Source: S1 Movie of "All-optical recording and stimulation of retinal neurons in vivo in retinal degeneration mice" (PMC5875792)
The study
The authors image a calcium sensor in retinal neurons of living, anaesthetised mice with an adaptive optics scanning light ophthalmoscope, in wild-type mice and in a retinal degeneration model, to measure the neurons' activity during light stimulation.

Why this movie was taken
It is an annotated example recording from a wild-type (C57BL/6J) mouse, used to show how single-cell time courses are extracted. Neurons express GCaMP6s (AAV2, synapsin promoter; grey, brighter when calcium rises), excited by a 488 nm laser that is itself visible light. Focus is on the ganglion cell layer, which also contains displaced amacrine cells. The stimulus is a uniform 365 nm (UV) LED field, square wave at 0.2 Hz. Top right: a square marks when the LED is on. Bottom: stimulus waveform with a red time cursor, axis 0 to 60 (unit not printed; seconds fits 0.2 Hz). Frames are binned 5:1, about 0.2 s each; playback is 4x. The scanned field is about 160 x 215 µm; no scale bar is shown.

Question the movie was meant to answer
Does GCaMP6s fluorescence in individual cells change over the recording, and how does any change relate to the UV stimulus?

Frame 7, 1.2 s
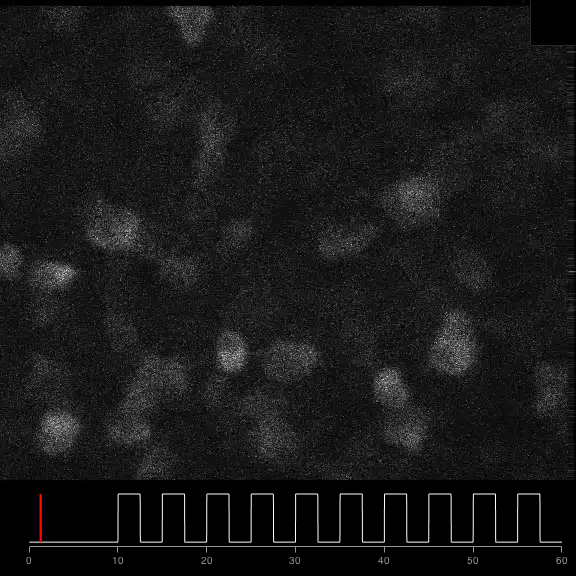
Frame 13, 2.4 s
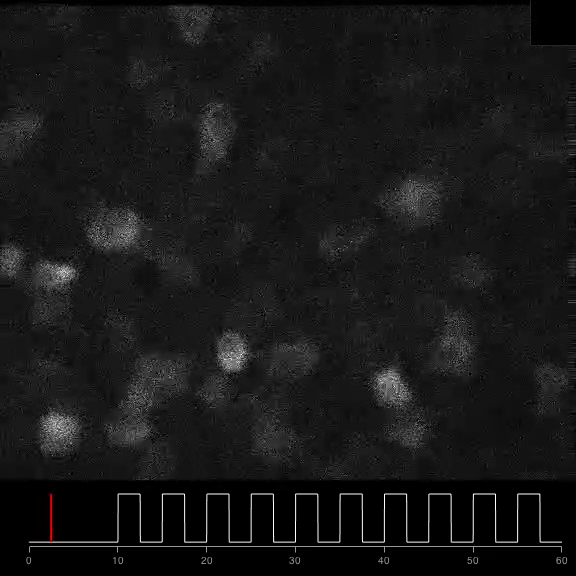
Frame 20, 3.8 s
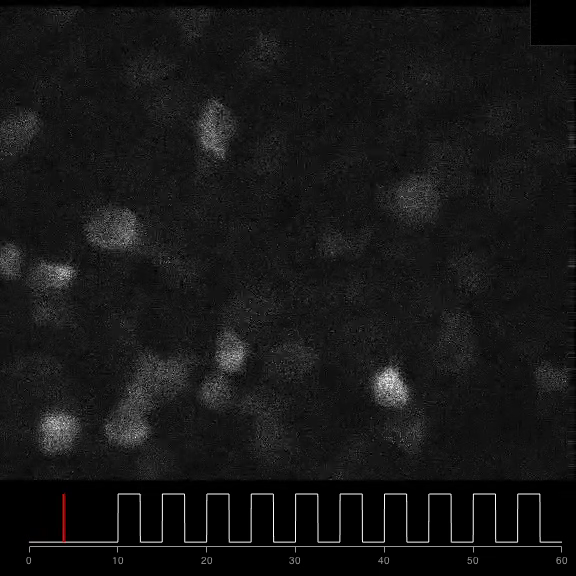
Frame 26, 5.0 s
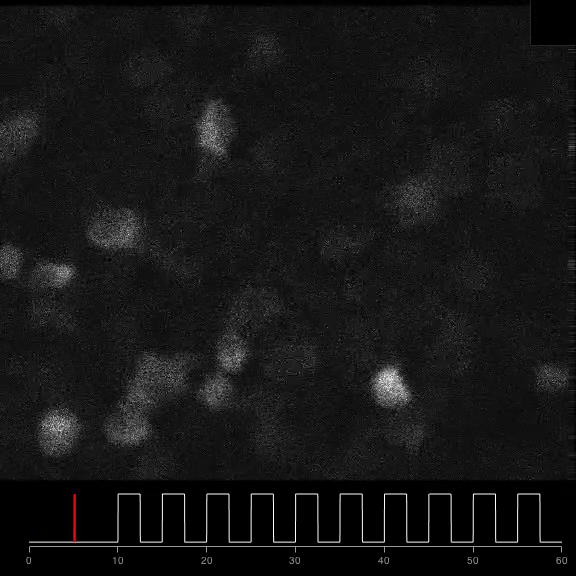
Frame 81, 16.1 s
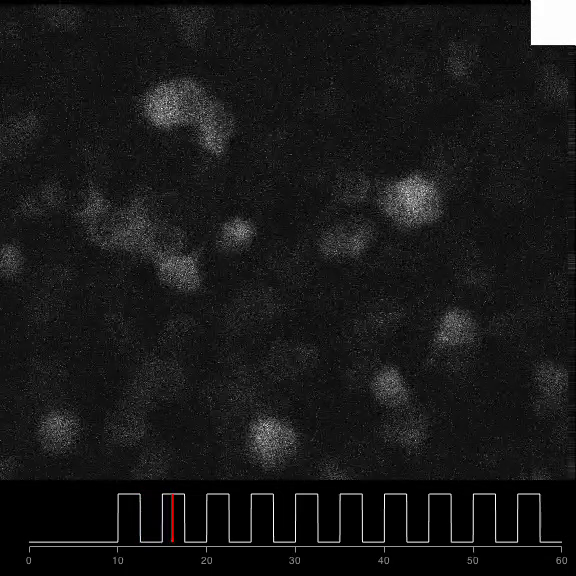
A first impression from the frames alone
The first UV pulses transfer sustained activity from one set of neurons to another. Seen: from 2.4 to 11.8 s the elongated soma and a compact soma are the most persistently bright cells under the 488 nm laser alone. Between 13.6 and 18.7 s the elongated soma fades to a faint remnant while the upper cell touching it takes over. The compact soma falls over the same pulses as the wedge-shaped, lower and brightest cells rise. The earlier set does not regain its level by 60 s, even in LED-off phases. Inference: this resembles a lasting state switch more than a cycle-by-cycle response. Candidates are UV cone drive suppressing cells that the laser had sustained (a chromatic or irradiance-dependent push-pull), adaptation of rod or M-opsin drive, or slow modulator release. Earlier notes treat the fading and rising cells separately; the coincidence in time, including between touching cells, is what deserves a test.

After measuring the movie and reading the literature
First UV pulses change which retinal neurons glow
In one recording from one living mouse eye, the first two ultraviolet pulses are followed within about ten seconds by dimming of most cells that had glowed under the blue imaging laser and by brightening of a few others, of which three keep responding, and the published traces very probably start just after this change.

The decisive controls do not exist here: no laser-only recording, no run in which UV stops, no second first trial. Everything below comes from one event in one field, so cause and mechanism are untested.

What is seen is clear. Under the 488 nm laser alone, some cells decay, some climb, and a few, such as the elongated soma, hold a plateau. After UV begins, the elongated soma falls from 54 to 6 above background, while the upper cell touching it rises from 3 to 64 and the lower round cell from 8 to 75; the elongated soma has not recovered at 60 s. Position and edge profile of a cell bright throughout do not change, which argues against a focal step.

How general is it? Of 14 laser-bright regions, 10 lost more than half by 20-25 s and 12 never regained their earlier mean. But only 7 fell clearly below the trend they already showed before UV, 7 regained at least half, and only 3 met both strict tests. The compact soma, one of the reader's two chief examples, was already declining on course. Of six large gains, three lasted and three faded; the wedge faded too. A lasting exchange thus fits the elongated cell and three ON cells well, and the two whole sets poorly.

"Transfer" is not shown. Most cells first brighten together, and the elongated cell jumps before it decays. Later polarity predicts direction better: 10 of 11 OFF regions fell and 6 of 9 ON regions rose. That split survives most of 15 analysis settings but not the strictest (p = 0.08), and one ON region fell.

My preferred account, inferred, is adaptation to a brighter UV regime, added to unfinished laser adaptation. Continuing laser adaptation alone remains a serious rival for half the cells. Opponency is untested.

The first pulse itself is odd: 10 of 11 later-OFF regions rose in it, and the three lasting ON cells rose only around or after its end. A brief mixed burst or residual neuropil could explain this without a true polarity change.

The authors report part of this, ascribing growth in one OFF cell to adaptation at light onset. Their Fig 3F fits the movie best from 20 s (r = 0.998), so the episode very probably lies just before the plotted window. The nearest paper, in macaque, reports a transient when imaging light comes on without prior adaptation and adapts the eye first. The kind of effect is known; the single-cell account of first UV pulses is a modest new case. First versus later trials, plus a 60 s laser-only run, would settle it.

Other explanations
1. Laser adaptation explains much of the loss (about 15% as main cause; certainly a contributor). For: half of laser-bright regions (7 of 14) end no more than 10 levels below their own pre-UV trend, including compact. Against: 5 nearly flat cells, slopes -0.3 to -1.2 per s, fell 17-44 below trend; the burst starts with the first pulse.
2. Lasting switch, or transfer between cell sets (about 10%). For: half-times within about 1.5 s; 3 of 14 regions combine a below-trend fall with failure to regain half; three gainers last. Against: most cells first brighten together; 3 of 6 large gains fade; one event cannot show coupling.
3. UV-green opponency or rod/M-opsin withdrawal (about 10%). For: the two lights favour different opsins. Against: opponent cells are about 3% or 2% in ex vivo surveys; no matched green stimulus here.
4. Focal step, drift or registration (under 3%). Against: stable persistent cells; the elongated cell brightens before it fades. No depth tracking is available.
5. LED leak, GCaMP bleaching or display scaling (under 3%). Against: no comparable background step at later pulses; opposite changes in neighbours.

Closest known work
Nearest: PMC9707781 (opened), macaque fovea, same method. Turning on the 488 nm imaging light without prior adaptation gives "a quick rise and slow falloff in fluorescence" in 62 ganglion cells; the authors adapt for 15-30 s first. Same: a transient on entering a light regime. Left as new here: in 14 mouse regions already under the laser, the loss seen over the first UV pulses, its relation to later polarity, and the first-pulse rise in 10 of 11 later-OFF regions.
PMC5875792 (source, opened): growth of cell F ascribed to adaptation; losses not described.
PMC5703729 (opened, passages): mouse rod responses recover progressively in bright light, with bleaching adaptation; different cells, method and time scale.
PMC7125151 (opened, passages): says scattered 488 nm light probably adapts cones.
PMC10040579 and PMC7997992, opened in passages: opponency is uncommon; no first-pulse effect in the passages seen.
PMC7203252 and PMC6261564, opened in passages: no such effect in those passages.

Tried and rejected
Whole-field registration gave false shifts of about -187 px when the bright-cell pattern changed; replaced by crops on persistent cells. First ROI phases were contaminated by shared OFF-phase glow. The 12-region OFF count of a check held one soma three times; recounted with merged ROIs, cell F added, five background settings and three thresholds. Edge sharpness is unreliable for cells dim in some windows. Slow-component correlation shows opposed blocks but cannot separate coupling from a common stimulus. An S-opsin bleach-rate estimate was left as inference.

